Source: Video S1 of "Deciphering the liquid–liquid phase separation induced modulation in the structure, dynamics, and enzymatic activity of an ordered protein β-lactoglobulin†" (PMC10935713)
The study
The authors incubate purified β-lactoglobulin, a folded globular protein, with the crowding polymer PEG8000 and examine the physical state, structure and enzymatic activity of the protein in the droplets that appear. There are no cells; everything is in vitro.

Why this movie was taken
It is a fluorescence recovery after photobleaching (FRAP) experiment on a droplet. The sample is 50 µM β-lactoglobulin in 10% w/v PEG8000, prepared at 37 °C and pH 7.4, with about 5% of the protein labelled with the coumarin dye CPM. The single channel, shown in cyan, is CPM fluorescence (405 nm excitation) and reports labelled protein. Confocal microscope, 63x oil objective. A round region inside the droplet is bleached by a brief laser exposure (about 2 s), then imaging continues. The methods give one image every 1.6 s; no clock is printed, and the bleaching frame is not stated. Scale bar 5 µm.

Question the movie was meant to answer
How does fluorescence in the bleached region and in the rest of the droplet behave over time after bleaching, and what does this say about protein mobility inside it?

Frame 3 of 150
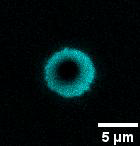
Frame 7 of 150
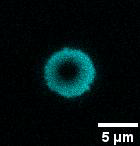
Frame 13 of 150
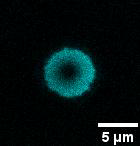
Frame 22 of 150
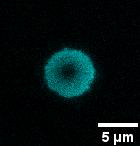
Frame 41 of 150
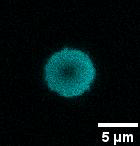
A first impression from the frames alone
The ring dims as the core refills: unbleached protein is shared inside the droplet, with no detectable early supply from outside. Seen: the core fills from its edge inward while the ring falls from about 76% to 64% of its original signal by 30 s, and the section's total stays near 57% over that time. Both regions then converge near 60%. Inference: labelled β-lactoglobulin moves within a nearly closed pool, so recovery to about 60% reflects dye destroyed by the bleach and not a 40% immobile fraction. A conventional FRAP curve normalised only to the core's own pre-bleach value would badly understate mobility. Established: other condensates show this mirror-image pattern when internal mixing dominates over exchange across the surface (PMC9758202).

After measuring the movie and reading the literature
Bleached droplet core refills from its own rim
In one milk-protein droplet, a bleached centre refilled mainly with protein from the rest of the same droplet, so the recovery probably stopped near 60% because dye was destroyed and not because 40% of the protein was stuck.

The tests that would settle this cannot be run here: there is no untouched droplet in view, no whole-droplet bleach, no raw data and no second movie. Everything below concerns one droplet (1 of 1).

A folded milk protein condenses with PEG into droplets. The middle of one, 6.2 µm wide, is bleached and imaged for four minutes. Where does the protein that refills the dark core come from?

Seen: the core climbs from zero to 0.58 of its starting brightness while the outer shell falls from 0.74 to 0.64 by 29 s and 0.60 at the end. The hole is off centre, which serves as an internal control. Of 12 rim sectors, the 9 that began brighter dim and the 3 that began darkest, beside the hole, end brighter; all finish at 0.56-0.64. Fading under the imaging laser would dim all 12. The early brightening is weak, about 2 standard errors in one sector, and absent in the outermost window; the far rim's fall is robust to window, drift correction and intensity scaling.

Inferred: protein redistributes inside the droplet, and the shared level near 0.60 mostly reflects dye lost in the bleach, leaving room for only a few percent stuck protein. In a simple model, exchange of 0.01 µm/s across the surface would leave the far rim far too bright (0.84 against 0.65).

Against: 'no early supply from outside' is weaker than the reader wrote. The section total changes by at most half a point in 40 s, but only if the display is linear; a modest intensity exponent makes it rise or fall. Some exchange balanced by fading is disfavoured, not excluded. The total later rises about 3 points; a closed sphere with a widely spread out-of-plane bleach can give such a rise, but with the wrong early course. No single diffusion coefficient fits, so 0.01-0.02 µm²/s is an order of magnitude. The ring was also not unbleached, and core and ring had not met at frame 98.

The paper reports near-uniform recovery, plots only the bleached spot, applies a bleaching correction and, in the passages read, claims no immobile fraction. So the caution about the plateau is sound but overturns nothing. Fig. 2e seems to show this droplet, and its uniform '40 s' panel does not match the movie at 40 s.

The signature is known: half-bleached condensates, including proteins with PEG, show it, called preferential internal mixing (PMC9758202). What is left as new is one β-lactoglobulin droplet.

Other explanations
1. Ring dims only by acquisition bleaching. Needs a reference droplet (absent). Against: 3 of 12 sectors brighten, dimming is graded with starting brightness, total is nearly flat over frames 81-150 while still being imaged. About 3% as main cause.
2. Moderate exchange with outside masked by acquisition bleaching. The total cannot separate them. 2D fits worsen as bleaching is raised (chi2/N 5.95 at 0, 7.4 at 1e-3 per s, 18.7 at 1e-2 per s), but all models misfit. About 15%.
3. 40% immobile. Against: rim and core meet. About 2%. A few percent immobile is not excluded.
4. Late 3-point rise = outside supply. Against: it starts after about frame 30 and stops by 81, whereas surface supply should be fastest first. A closed 3D sphere with a widely spread out-of-plane bleach also gives a rise with no outside supply (total 0.50 to 0.59, end 0.596) but starts too low, rises from the start, and fills the core too fast. Focus or laser drift is possible. Unresolved.
5. Display scaling. An exponent of 1.35 improves the closed 2D fit (chi2/N 16.6 to 4.5); it changes levels and the total, not the directions.

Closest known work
PMC9758202 (nearest; opened in passages): half-bleached condensates, including DDX4-YFP/PEG and GFP-HP1α/PEG, show the bleached half rising and the unbleached half dipping, 'preferential internal mixing'. Same: mirror-image signature and its reading. Differs: half bleach, reference object, calibration. Left as new: only that one β-lactoglobulin/PEG droplet shows it with a central spot.
PMC8580480 (passages): fits D inside from full spatial profiles with boundary supply treated separately; whole-droplet bleach, other materials.
PMC11424094 (passages): theory of what limits exchange; 1 µm LAF-1 droplet recovers in about 1.3 h.
PMC3415426, PMC5910415, PMC6451077 (search listing only): acquisition bleaching, bounded geometry and pixel-based FRAP.
PMC10935713: source, passages and figures as listed.

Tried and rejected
- Drift, saturation, duplicates: negligible; drift correction leaves slopes unchanged.
- Fast pool mixing during the bleach to explain the rim's instant loss: not favoured, core is at zero in frames 3-4.
- 2D fits: single D, immobile share, acquisition bleaching, axial source, surface exchange, two-zone D, intensity exponent, black offset; best chi2/N 2.1 from a five-parameter model too flexible to interpret.
- 3D centred sphere: chi2/N over 100. 3D off-centre sphere: end level and late rise come close only with a wide axial bleach, and then the early core and total are wrong.
- Far-field background is flat but near black level, so it does not control for laser drift.

